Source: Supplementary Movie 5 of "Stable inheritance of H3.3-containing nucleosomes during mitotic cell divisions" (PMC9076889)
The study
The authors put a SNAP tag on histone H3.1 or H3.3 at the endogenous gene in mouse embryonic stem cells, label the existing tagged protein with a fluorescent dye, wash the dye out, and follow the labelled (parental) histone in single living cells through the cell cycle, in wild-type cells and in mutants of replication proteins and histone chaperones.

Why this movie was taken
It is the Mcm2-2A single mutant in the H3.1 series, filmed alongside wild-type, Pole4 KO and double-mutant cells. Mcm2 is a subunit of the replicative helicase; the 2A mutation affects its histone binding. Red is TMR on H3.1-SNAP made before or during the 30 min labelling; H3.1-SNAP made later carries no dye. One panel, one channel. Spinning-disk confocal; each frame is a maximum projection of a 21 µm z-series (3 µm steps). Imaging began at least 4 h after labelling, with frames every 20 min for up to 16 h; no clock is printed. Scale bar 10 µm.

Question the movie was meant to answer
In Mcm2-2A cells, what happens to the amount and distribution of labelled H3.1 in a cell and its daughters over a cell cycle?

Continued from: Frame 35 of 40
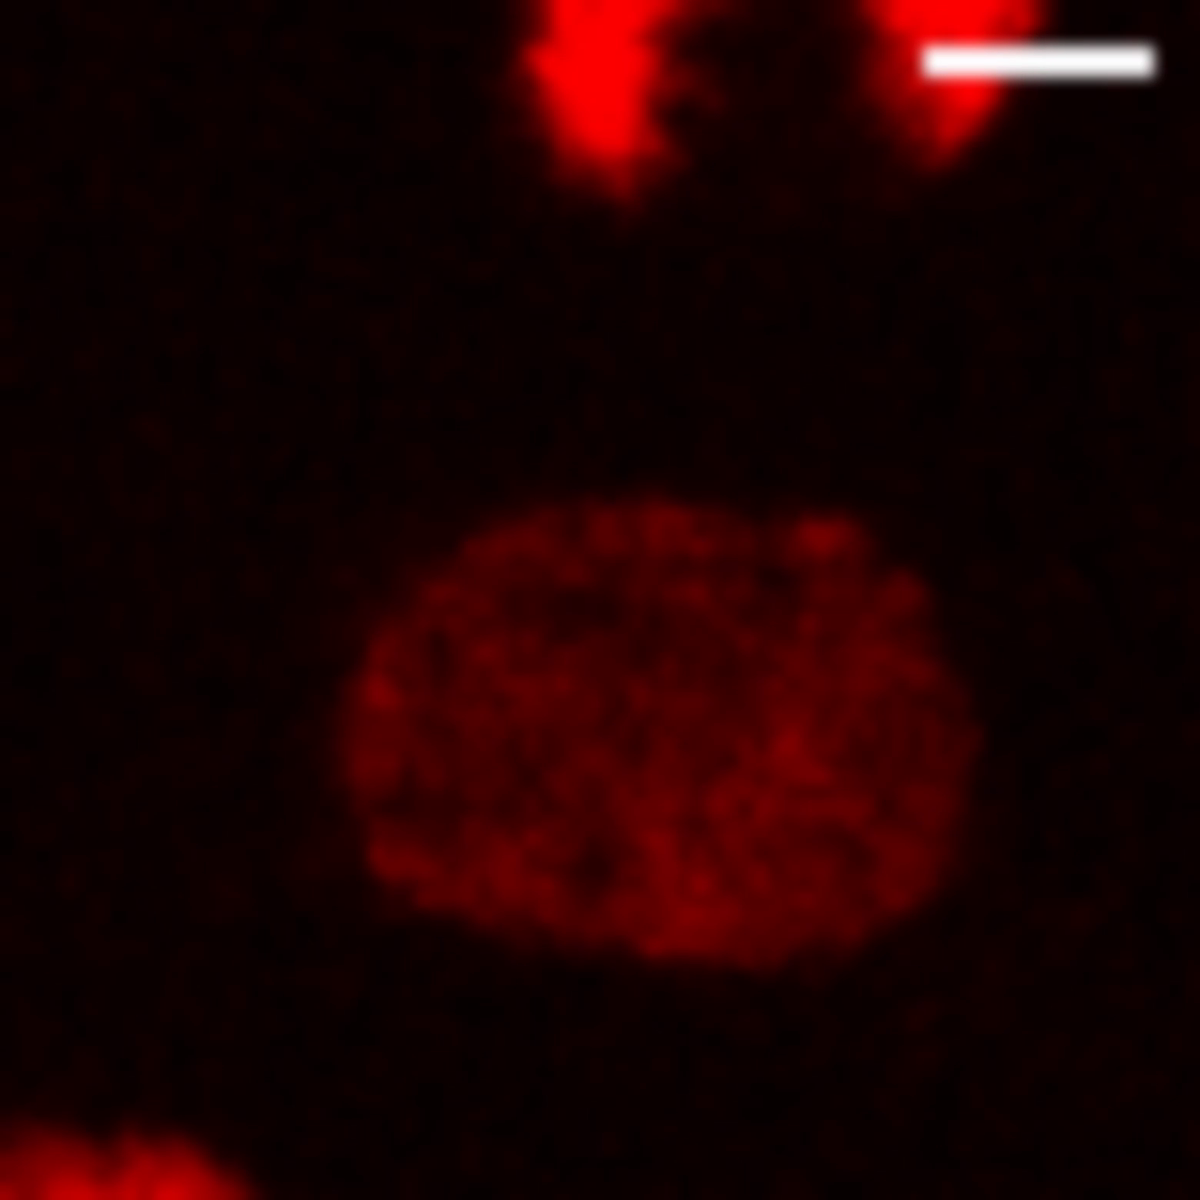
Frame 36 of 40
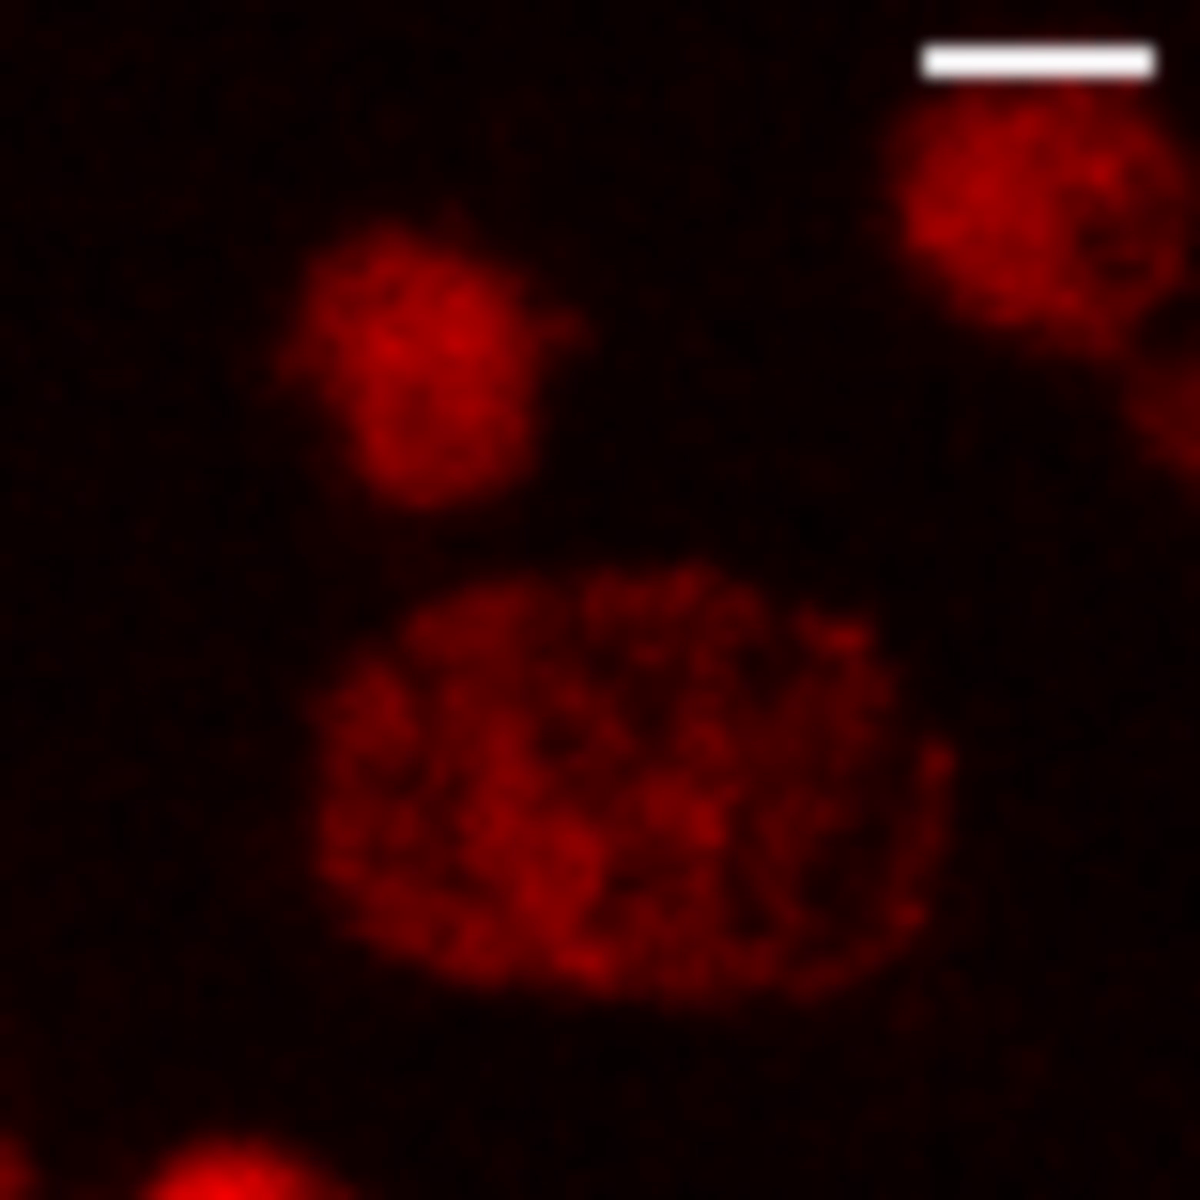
The central cell is now probably entering mitosis. Its parental H3.1, finely spread until now, has gathered within 20 minutes into coarse TMR-bright strands and clumps with dark gaps between them, some lining the nuclear rim. This is the coarsest texture so far and fits prophase, when condensin, from other work, compacts chromatin while the envelope is still intact; the nucleus keeps its smooth oval, about 27 by 19 µm. The nucleolar region no longer stands out, so its earlier fragmentation was probably the start of this. Labelled histone is being concentrated in place, with no visible loss.

The neighbour's two chromosome sets have become daughter nuclei about 27 µm apart. Both are dimmer than in anaphase, as decondensation would produce, and one shows a darker area, perhaps a reforming nucleolus. Now in fuller view, they are of similar size and brightness, so both Mcm2-2A daughters inherited substantial, roughly comparable old H3.1, although modest asymmetry could be missed by eye.

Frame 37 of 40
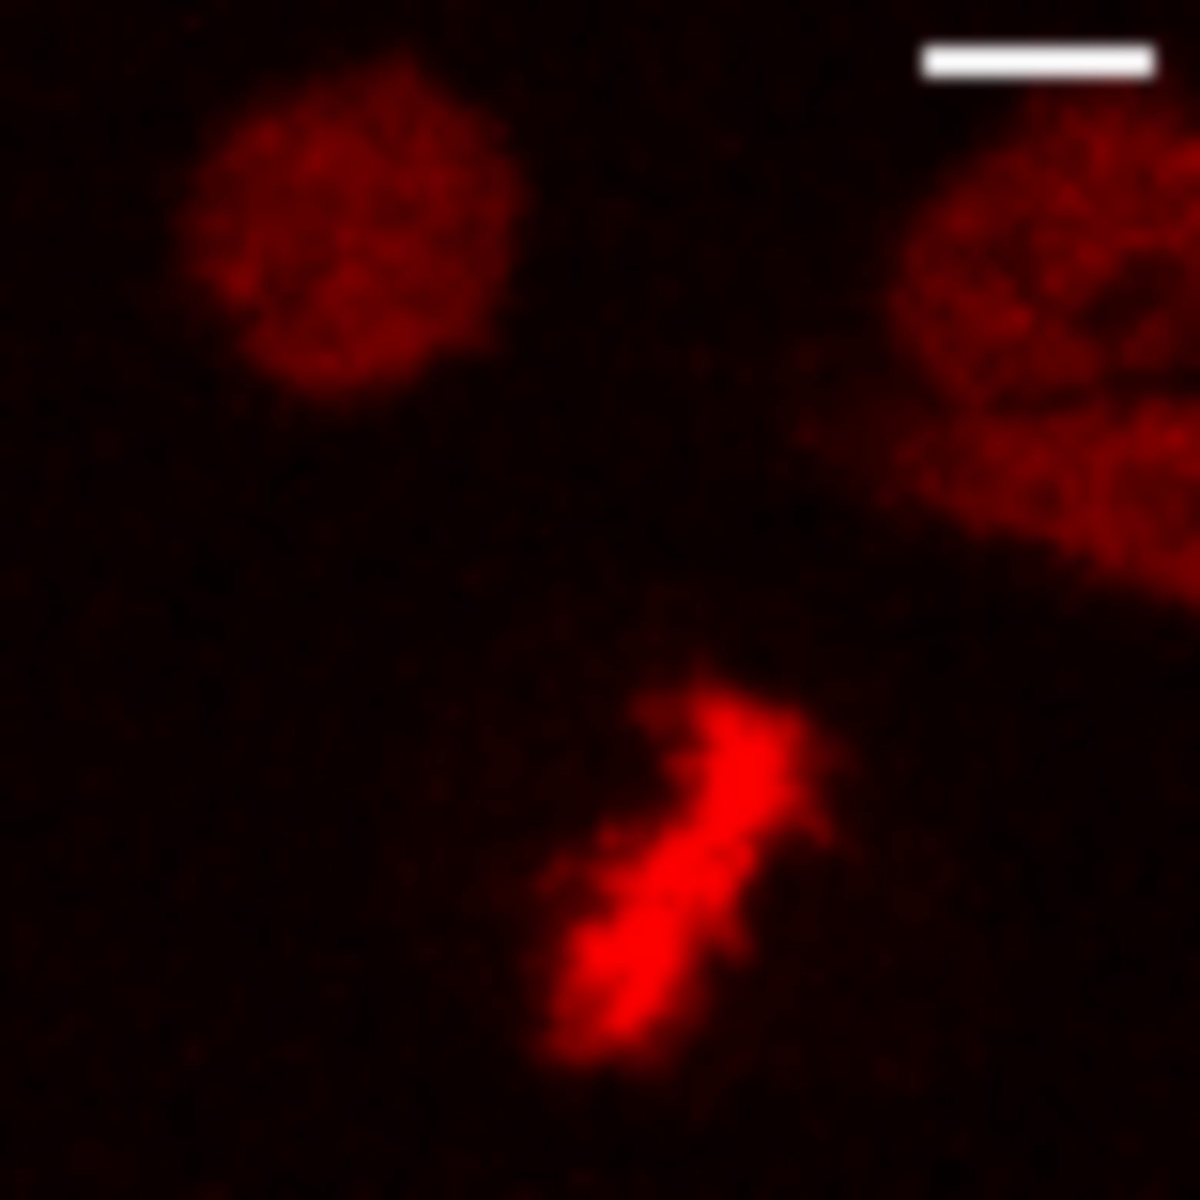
The central cell has gone from prophase to a chromosome plate within 20 minutes, which confirms mitotic entry. The envelope has presumably broken down: the oval nucleus is gone, and the chromosomes form a dense TMR bar about 18–19 µm long and 4-5 µm wide, as a plate seen edge-on would look. Microtubules capturing kinetochores would gather the chromosomes this way, though no spindle is labelled. Ragged arms protrude from both faces, so this is late prometaphase or metaphase, without sister separation yet. If the plate holds its orientation, the sets will part across its short axis.

Nearly all parental H3.1 stays on these chromosomes. A very faint TMR haze surrounds the plate out to several micrometres, only about 1–3% as bright as the chromosomes. It could be a small unbound pool of labelled histone spreading through the cell once the envelope is gone, or out-of-focus light from the plate. The brightness of the bar reflects compaction and is partly saturated, so total histone cannot be compared with interphase.

The neighbour's daughter nuclei have enlarged, the fully visible one to about 15 µm across, and dimmed together as chromatin decondenses. The visible one keeps almost the same summed signal while it swells, so it is spreading its histone rather than losing it. They remain similarly bright, which supports roughly comparable inheritance, although one is cropped.

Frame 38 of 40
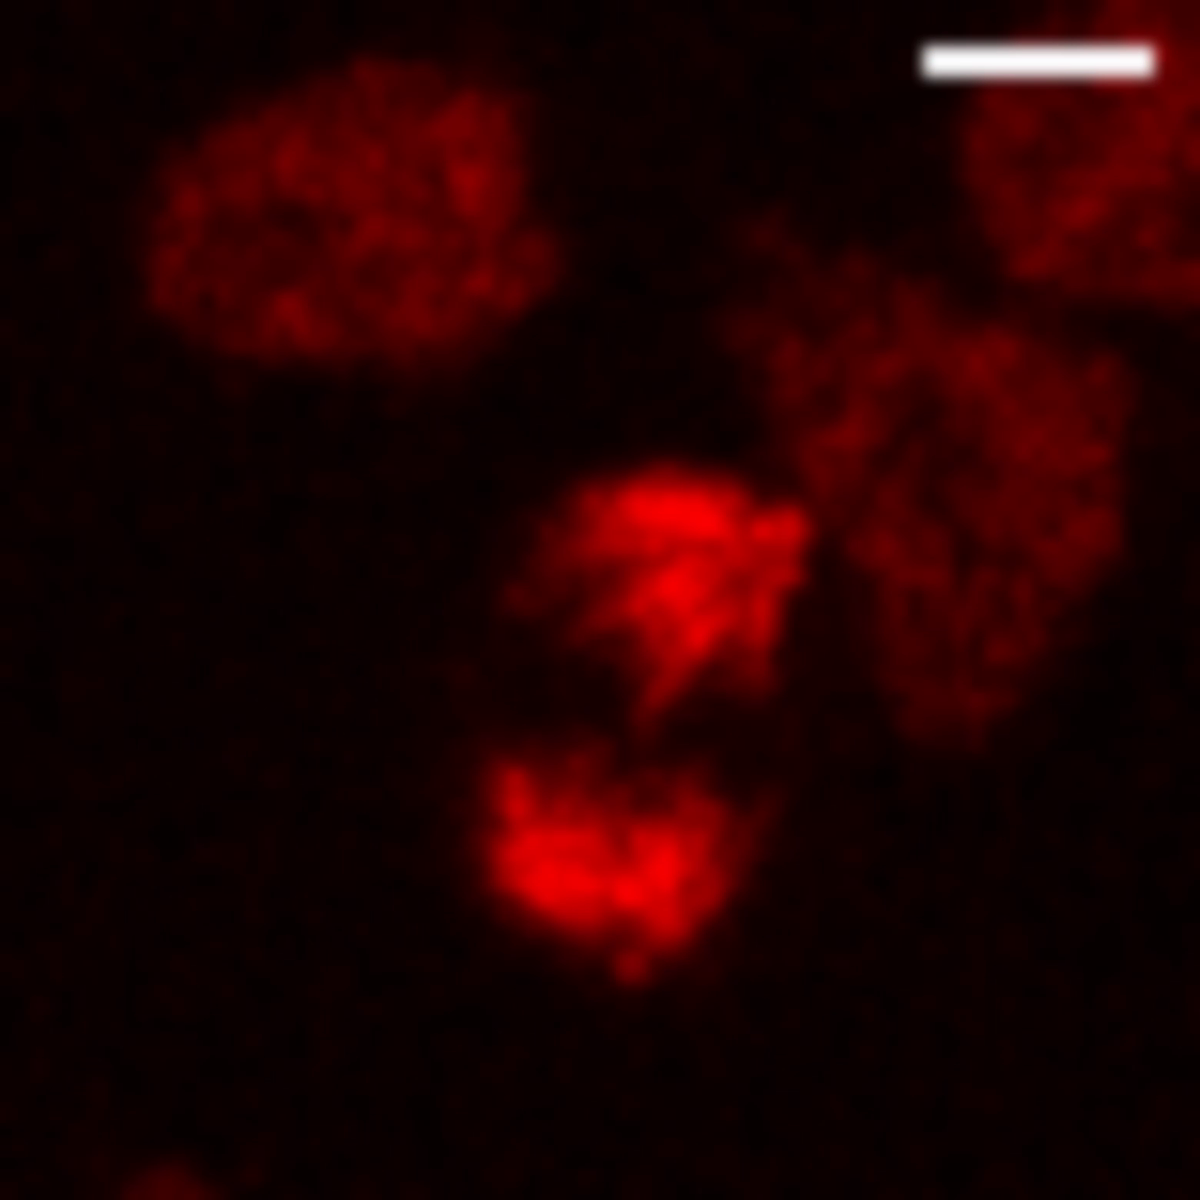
The central cell has separated its sister chromatids within the last 20 minutes and is now in mid to late anaphase, with parental H3.1 going to both sides. Two TMR-bright sets lie about 13 µm apart, with ragged arms trailing toward the gap between them, as expected when kinetochores lead toward the poles. Loss of cohesion and spindle pulling would produce this, though neither is labelled. No continuous bridge crosses the gap. The sets did not part across the plate's earlier short axis as I expected: the division axis now lies within about 15° of its former long axis, so the spindle or whole cell probably turned by some 75° before or during anaphase.

The sets are similar in size, and their summed TMR differs by only about 10%. They are almost free of saturation, so old H3.1 is divided roughly equally, within what projection and overlap allow.

The neighbour's isolated daughter has spread to about 18 by 14 µm. Two nuclei now lie on the opposite side; the brighter one, nearly matching the isolated daughter, is more likely its sister than the dimmer one, but the pairing is not certain.

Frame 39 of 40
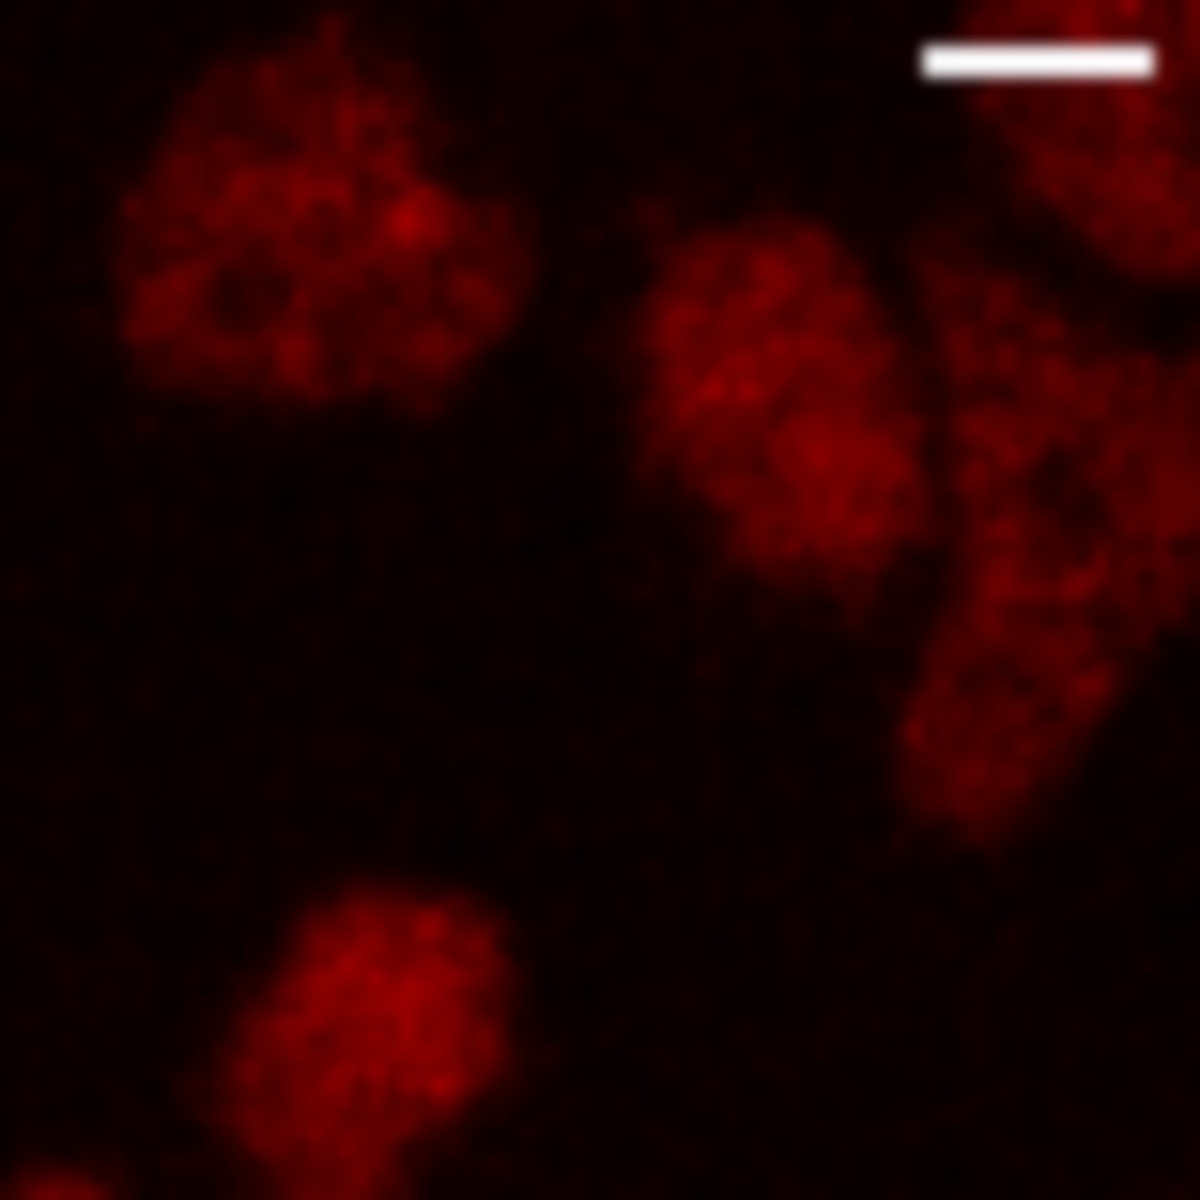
The central cell has finished separating its chromosomes, and each daughter is now rebuilding an interphase-like nucleus with parental H3.1 in it. In 20 minutes the ragged anaphase sets have become two smooth, oval, finely mottled nuclei about 11-12 by 14-16 µm, and their spacing has grown from about 12 to 32 µm. Spindle elongation, cytokinesis and respreading of the daughter cells probably all contribute, though no membrane is labelled. No TMR bridge or lagging fragment lies between them, so segregation looks clean.

TMR dims in both as chromatin decondenses, which need not mean histone loss. Now apparently below saturation, the nuclei look similarly bright, the more compact one perhaps slightly brighter, so old H3.1 was shared roughly equally. Total retention through replication would need summed intensity, which the eye cannot judge.

The neighbour's isolated daughter has rounded out to about 17 by 16 µm, with dark areas that are probably reforming nucleoli, so it is further into G1.

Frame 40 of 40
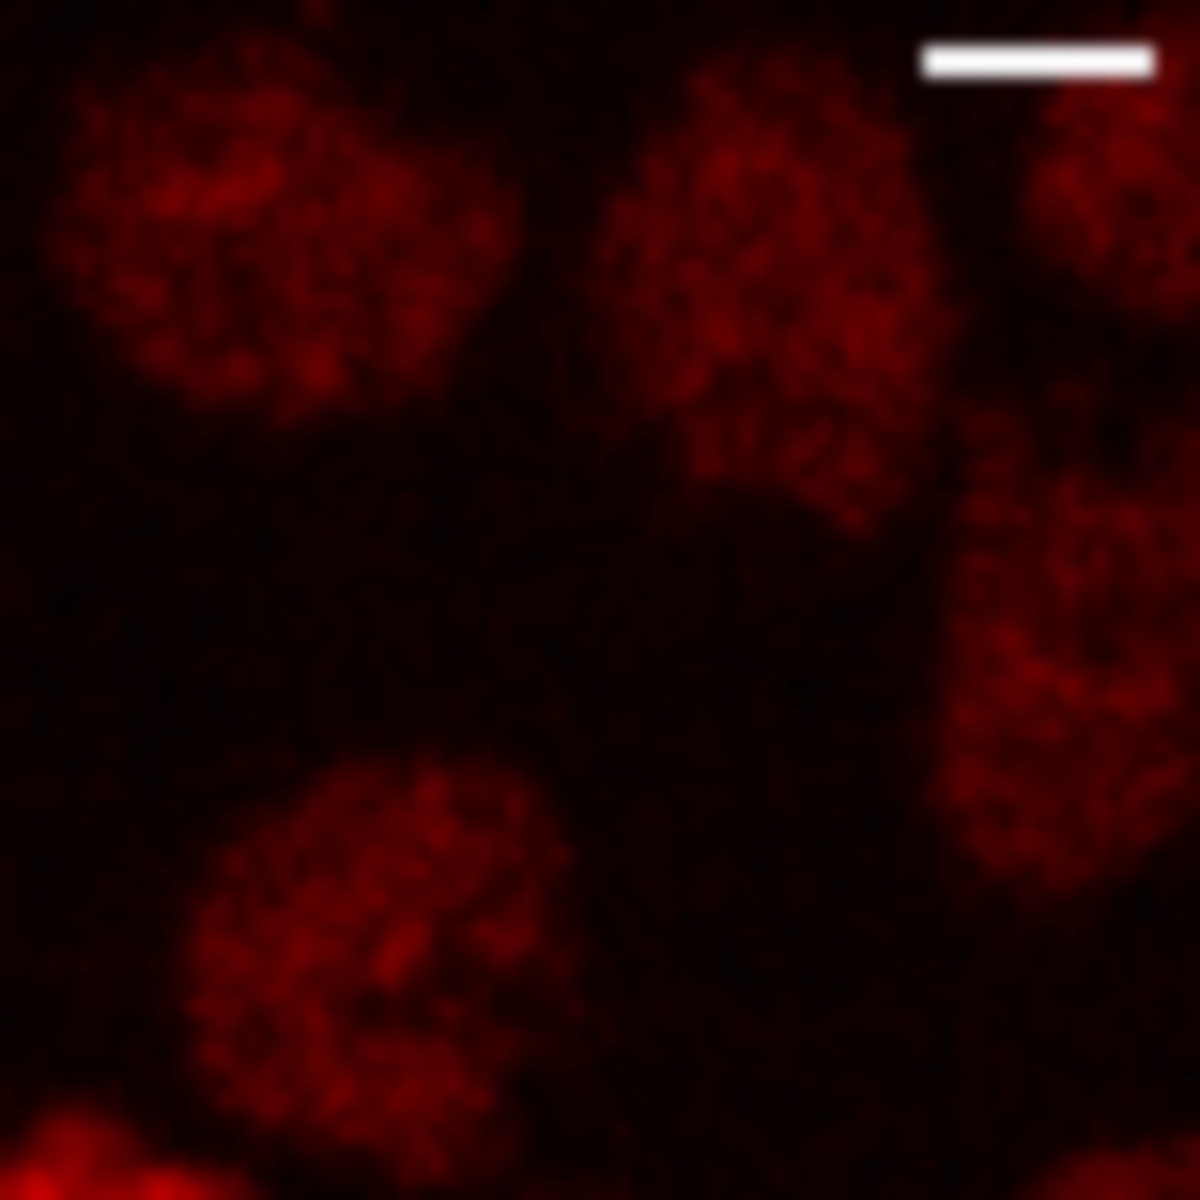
Both daughters of the central cell move further into early G1 as their nuclei swell and their chromatin opens, carrying parental H3.1 with it. In 20 minutes they grow to roughly 15 by 20 and 16 by 19 µm, while their spacing stays near 34 µm, so separation has largely stopped. Nuclear import and decondensation probably drive the swelling. Dark gaps now open in the TMR mottle of the lower-lying daughter, probably where nucleoli are reforming.

Both dim together by about 30%, but their summed TMR does not fall, so the same histone is simply spread through larger nuclei. The two sums differ by only about 5%, which supports roughly equal inheritance in this Mcm2-2A cell. Together the daughters hold about 90% of the projected signal the mother had just before prophase, so division itself costs little or no labelled H3.1, given that the projection is uncertain by about that much. Over about 13 hours, most parental H3.1 therefore survives. Without an S-phase marker or summed z-stacks, the modest fall during late interphase cannot be assigned to forks, and equal daughters do not mean equal recycling to leading and lagging strands.

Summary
H3.1 is assembled into chromatin at replication forks, where old H3–H4 must be transferred to the new strands. Mcm2 normally helps by binding it. TMR shows where H3.1 made before the end of labelling goes.

From 0 to about 11 h 20 min the central Mcm2-2A cell stayed in interphase, with labelled H3.1 throughout its chromatin. Its soft nucleus rocked, turned, folded and broadened from about 22 µm to 28 by 21 µm. TMR per area fell by about 35%, but nuclear area rose by about 40%, so most of the dimming is spreading. Summed over the nucleus, the projected signal stayed level for about 6 h and then slipped by about 13% before mitosis.

The neighbour was in anaphase or telophase at about 11 h 20 min. The central cell was in prophase at 11 h 40 min, had a chromosome plate at 12 h and was in anaphase at 12 h 20 min. Compaction brightened TMR without adding dye. By 12 h 40 min two nuclei had formed; at 13 h they were larger, dimmer and more open.

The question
The movie answers this largely for one cell. Labelled H3.1 stays in chromatin through interphase (frames 1–35), remains on mitotic chromosomes apart from a faint haze (36–38) and passes to both daughters in amounts equal within about 5–10% (38–40). Together the daughters hold about 90% of the mother's projected signal before prophase, so this cell does not lose it wholesale.

A modest loss before mitosis is possible. The same sum stays within about 2% in the two wild-type H3.1 cells (Movies 1 and 3), although their nuclei also grow by half or more. It falls by about 8% in the Pole4 KO cell (Movie 4) and 12% in the double mutant (Movie 6), against 13% here. The late start argues against steady bleaching. But this compares only one or two cells per genotype, with maximum projections, unknown display scaling and no S-phase marker. In separate work, MCM2-2A cells send old histones mainly to the leading strand without losing them, and losing POLE4 as well releases some (PMC11837984). Equal daughters do not reveal strand bias.

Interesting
The nuclear notch recurs for hours and nearly disappears before mitosis (frames 1, 19, 26, 35). It might house the centrosome and its microtubules, relaxing as centrosomes separate. The pattern is clear; the cause is a guess. Label centrosomes, microtubules and lamin, then depolymerise microtubules or inhibit dynein.

The chromosome sets separated close to the plate's former long axis (frames 37–38). The spindle or whole cell probably turned by about 75° within 20 minutes, perhaps under cortical dynein or neighbour contact. The two wild-type cells parted across their plates, but the Pole4 KO cell also parted near its plate's long axis, so this is not special to Mcm2-2A. I am moderately sure, since the plate could have been tilted. Image tubulin and membrane every minute in 3D, in wild-type and mutant cells.

Nearby nuclei differ in TMR brightness at the start and end (frames 1, 40). This could reflect cell-cycle stage, division history, H3.1 expression or nuclear thickness. The difference is clear, the cause is not. Sum z-stacks with a DNA dye and PCNA marker, and trace lineages from labelling; this would also show whether the late-interphase fall coincides with S phase.

